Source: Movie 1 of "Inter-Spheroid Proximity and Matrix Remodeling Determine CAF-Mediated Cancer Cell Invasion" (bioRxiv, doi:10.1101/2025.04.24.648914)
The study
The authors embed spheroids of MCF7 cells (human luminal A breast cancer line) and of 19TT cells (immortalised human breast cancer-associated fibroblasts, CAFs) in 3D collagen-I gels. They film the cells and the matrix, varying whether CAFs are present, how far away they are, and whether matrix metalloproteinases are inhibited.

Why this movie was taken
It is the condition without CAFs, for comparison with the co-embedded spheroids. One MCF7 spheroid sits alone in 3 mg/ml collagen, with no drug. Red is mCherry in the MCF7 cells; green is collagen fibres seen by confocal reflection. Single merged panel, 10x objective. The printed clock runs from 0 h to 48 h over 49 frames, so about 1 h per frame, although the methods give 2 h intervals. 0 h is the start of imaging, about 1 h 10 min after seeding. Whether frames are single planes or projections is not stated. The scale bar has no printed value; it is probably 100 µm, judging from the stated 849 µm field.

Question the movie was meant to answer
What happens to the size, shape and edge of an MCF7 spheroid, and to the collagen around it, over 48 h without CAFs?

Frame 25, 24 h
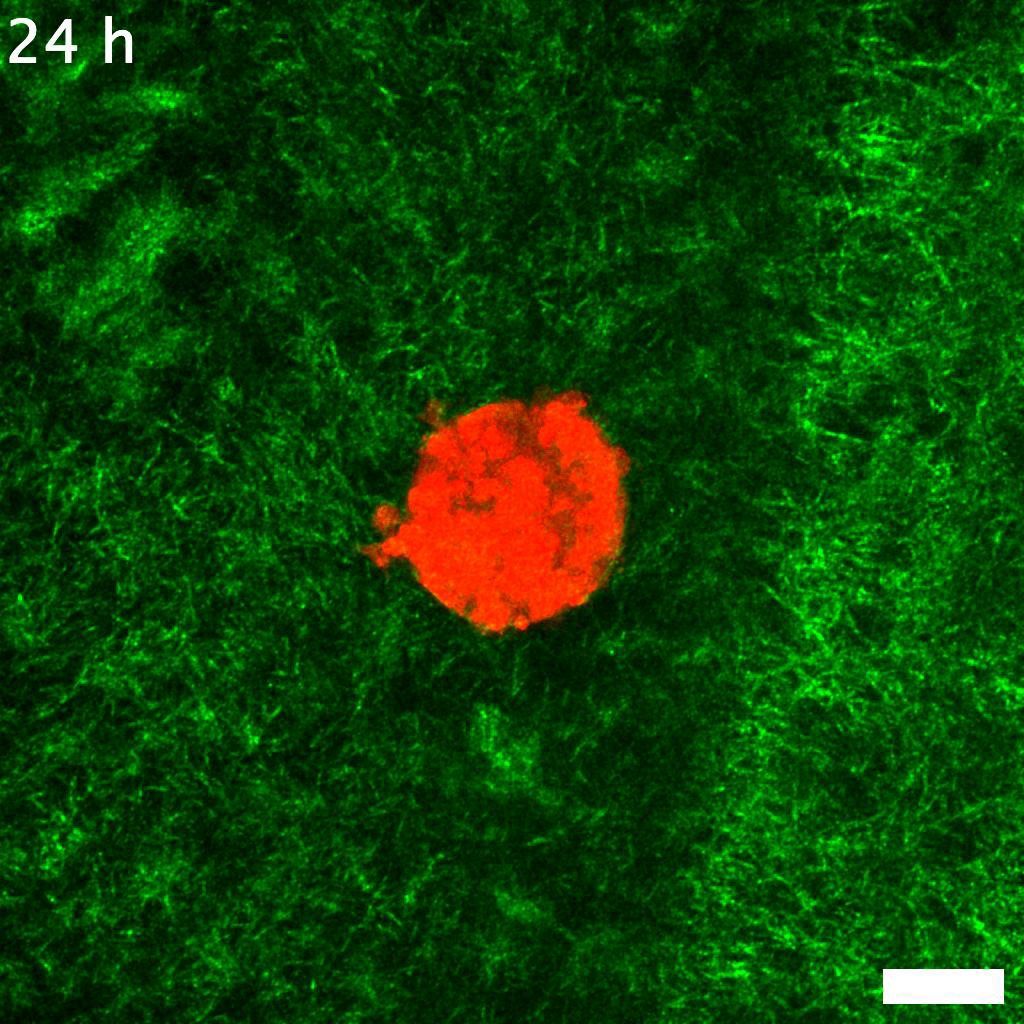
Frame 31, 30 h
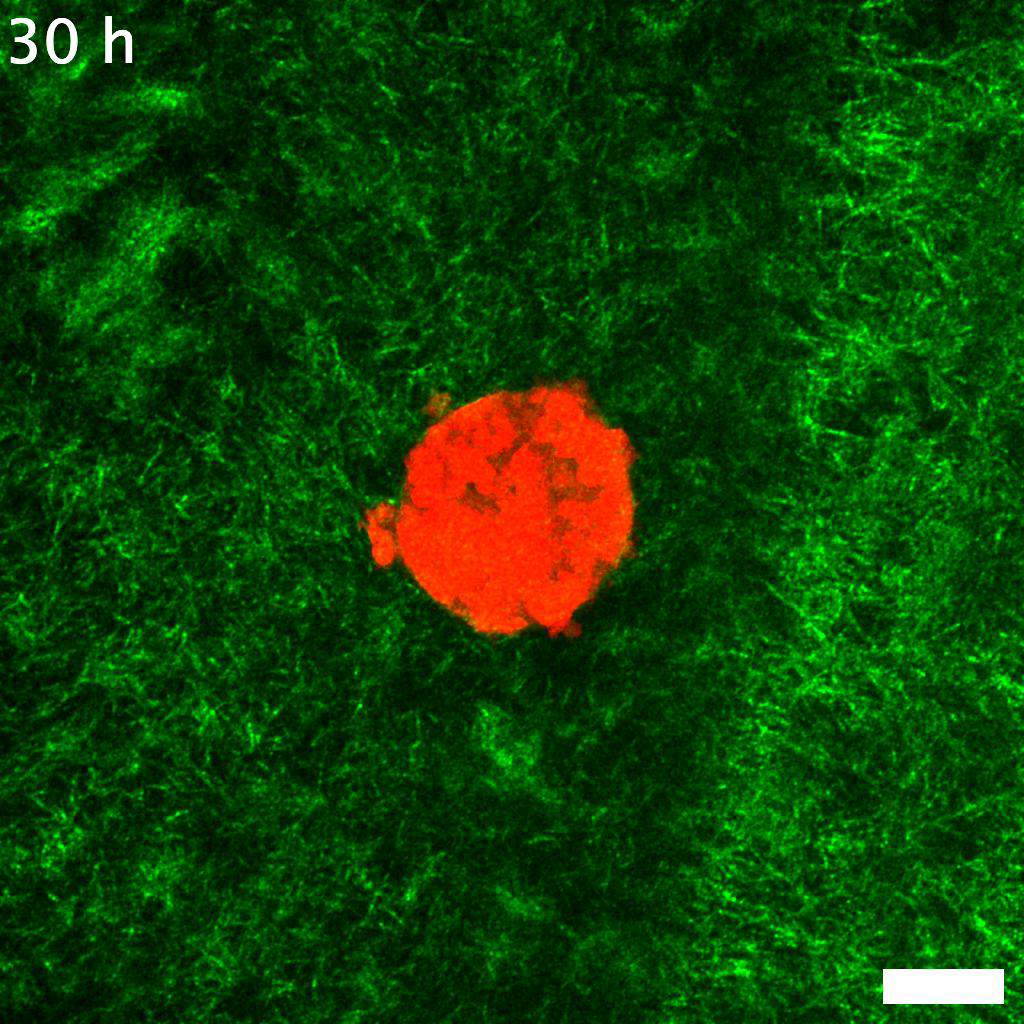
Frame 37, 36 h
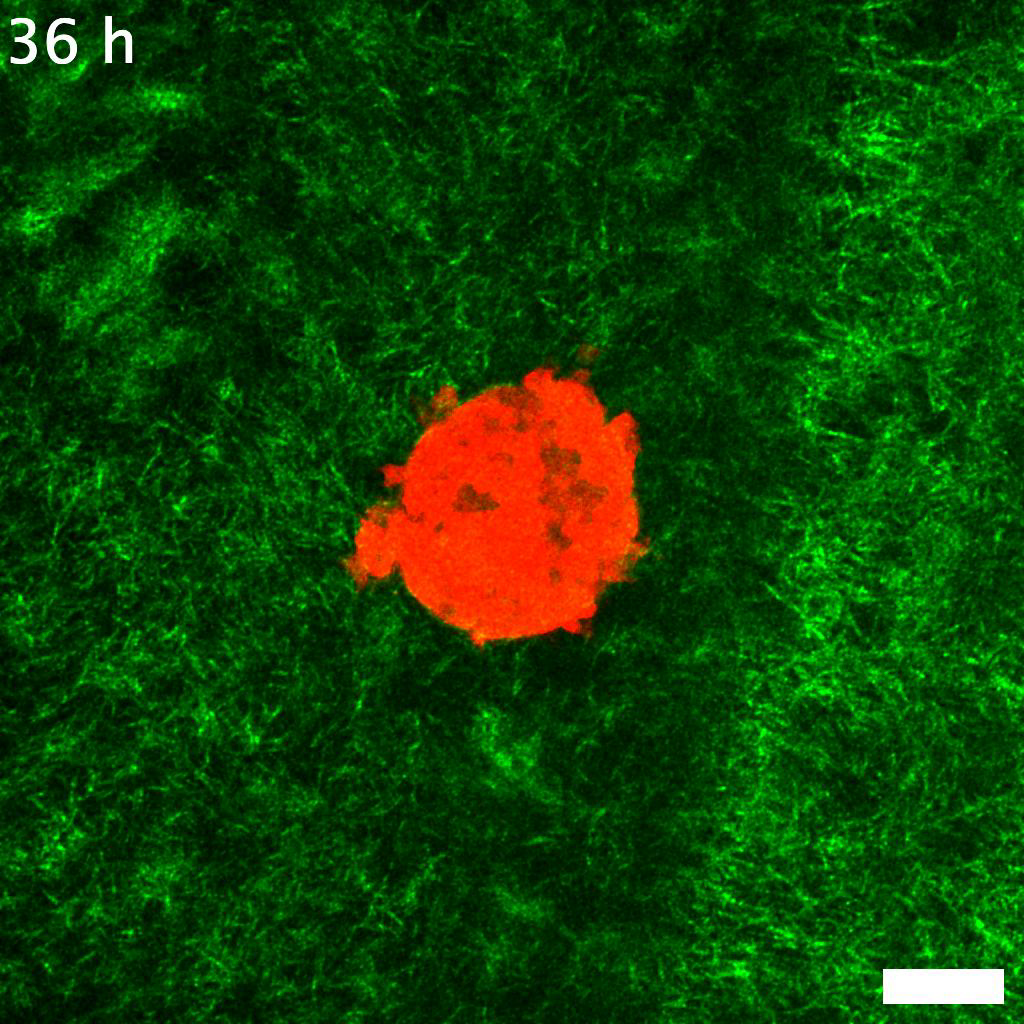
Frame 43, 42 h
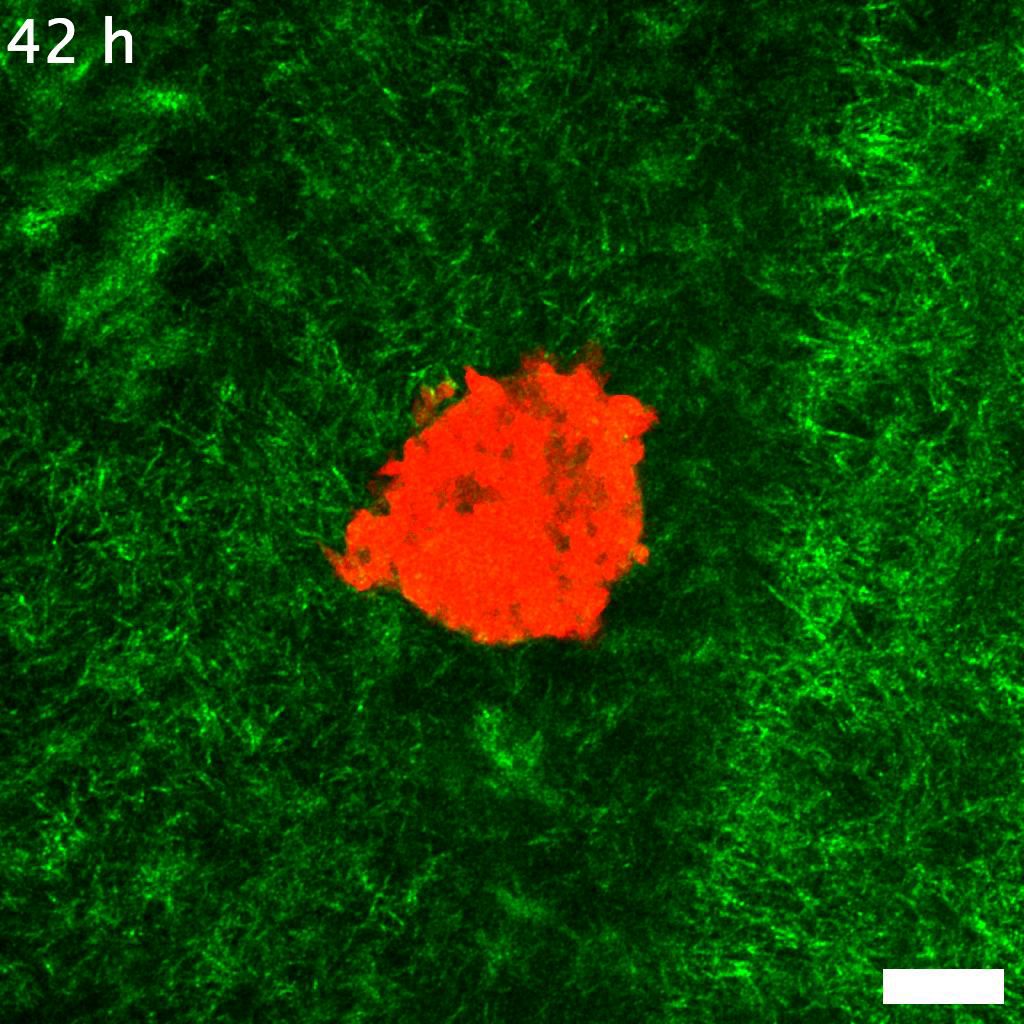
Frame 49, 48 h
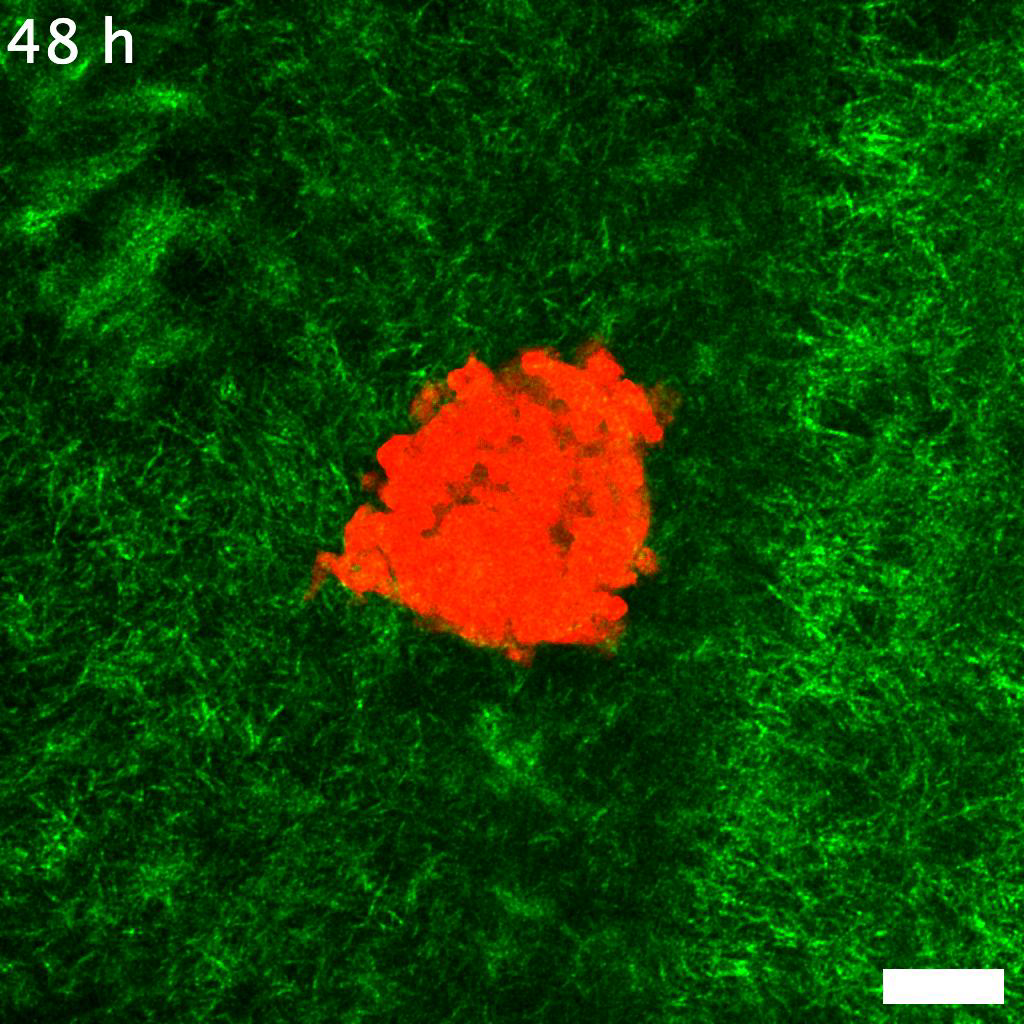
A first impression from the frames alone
The tumour edge advances tens of micrometres without visibly displacing collagen ahead. Seen, using the earlier notes' measurements: the mass advances about 30 µm after 24 h while nearby collagen moves outward by less than about 2 µm. No dense rim or cleared halo is evident. Inference: an expanding solid ball should push an attached elastic network outward. The volume may instead be accommodated by cells moving between fibres, fibres being engulfed or compacted within a very thin layer, local degradation, or the mass overlapping collagen at another depth. Known from other work: MCF7 cells are poor in MT1-MMP, so broad proteolysis is not the easy explanation.

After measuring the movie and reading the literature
Tumour ball spreads without pushing collagen outward
In both filmed balls of MCF7 breast cancer cells without fibroblasts, the edge advanced by tens of micrometres while the collagen just outside hardly moved outward in one and was drawn slightly inward in the other; how the cells come to occupy the gel was not tested.

What cannot be tested here comes first. The movies show one plane, reflection fades beneath cells, and nothing blocks adhesion, contraction or proteases in a CAF-free movie. The mechanism is therefore inferred.

What is seen: an elastic gel bonded to a growing ball should be pushed outward. In 2 of 2 CAF-free MCF7 spheroids it is not. In Movie 1, between 24 and 48 h, the equivalent radius grows from about 99 to 129 µm (29-32 µm gain at every threshold). Of 163 patches tracked within 40 µm of the final edge, 1 moved outward by more than half that advance and 5 by more than 5 µm. The median is about 0.5-0.6 µm, and up to 0.55 µm within 14 µm of the edge in 6 h steps. In Movie 5, between 12 and 24 h, the edge gains 20 µm while 225 of 238 nearby patches move inward; the inward motion, about 1.7 µm, survives removal of field-wide strain.

The tracker recovers synthetic pushes and finds 21-32 µm of inward pull around a CAF spheroid, though not close to it.

Some results cut the other way. One flank is pushed about 2 µm. Outward tails reach 4 µm near the edge and more in small patches. At 46 h the fibre pattern 5-10 µm ahead is partly disturbed, and a faint band lies inside the margin; thin compaction is possible. At 30 h, 80% of newly red area still shows old fibres, so early advance partly overlies collagen; by 46 h only 23% does. Movie 2 gives outward medians over 48 h, with few survivors in a CAF-disturbed gel. Movie 1 also grows faster than the typical lone spheroid plotted.

My reading, at even odds, is adhesive spreading: outer cells move among fibres and rework them locally. Thin compaction, a seam above the pre-set collagen bed, overlap in depth and cell-scale proteolysis all remain. Fig. S4 shows a BB94-treated MCF7 spheroid with lobes, but no displacement.

The paper reports expansion with unchanged orientation, brightness and void fraction, not displacement. Nearest in print, expanding glioblastoma spheroids draw collagen inward, and outward deformation was absent in a range of other spheroids. MCF7 in non-adhesive agarose does push. What remains new is the measurement for MCF7 in collagen: a modest new case of a known kind, and a caution against reading area growth as pressure.

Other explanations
(a) Thin compaction or buckling of collagen at the edge, about 15%: fibre networks can yield locally, so little displacement reaches further out. For: faint band inside the margin, pattern loss 5-10 µm outside. Against: no bright rim outside; median no more than 0.55 µm at 7-14 µm. Not excluded.
(b) Spreading along a seam, about 15%: spheroids in fresh collagen are laid on a pre-gelled bed. Against: textured collagen lies ahead and is overrun in place. Not excluded.
(c) Projection or overlap at another depth, about 10% as main cause. For: 80% of newly red area keeps texture at 30 h; area in the paper is from maximum projections. Against: the texture-free hole reaches the red radius by 46 h (128.5 v 126.4 µm), though shadowing could mimic this.
(d) Local MMP degradation in a cell-thick zone, about 10%: untested here. Broad degradation is not supported: flat void fraction. Fig. S4 shows one BB94-treated MCF7 spheroid with lobes at 24 h and flat averages (n=5), but no area or displacement.
(e) Out-of-plane push: shifts of several µm would be missed; correlation of 0.78-0.83 next to the edge argues against large ones.
(f) Tracker blindness: not supported (synthetic and CAF controls), with the near-field limit noted.
(g) Threshold or gain: excluded for 24-48 h.

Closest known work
Nearest: PMC11069407 (opened). Drug-treated glioblastoma spheroids expand in collagen while the gel moves inward and matrix markers gather at the surface. Same: spheroid outward, gel inward or still. Differs: cell type, drug, about 7 h, about 11 µm radius change.
PMC7192581 (opened): spheroids in collagen; outward deformation from growth expected but seen in none of those studied; "MCF" had no match in it.
PMC10585335 (opened): not observed in A549; the same passage speaks of a decline in outward-directed deformations in SK-MES-1, so it is not a universal rule.
PMC10875056 (opened): MCF7 in collagen grows and spreads, attributed to adhesion and migration; in agarose it exerts outward expansion stress measured with beads. No collagen displacement in the passages read.
PMC2645686 (abstract only): growing spheroids in agarose.
Left as new: numbers for untreated MCF7 in collagen, advance against displacement, in two spheroids.

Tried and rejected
Direct matching over 0-12 h and 0-24 h in Movie 5, and throughout Movie 4, gave mixed matches; replaced by chained tracking and shorter windows. One run failed on a code error. Movie 2 over 48 h gave outward medians but is confounded by CAFs. Single-frame texture correlation under red was ambiguous (null 95th percentile 0.58), replaced by five-frame means. The idea that inward motion is only gel settling was tested by affine removal and not upheld for Movie 5 at 12-24 h. Movie 8 as an MMP test was dropped because its frames match vehicle control. Mass balance of the inner rim was not attempted: reflection is not quantitative.

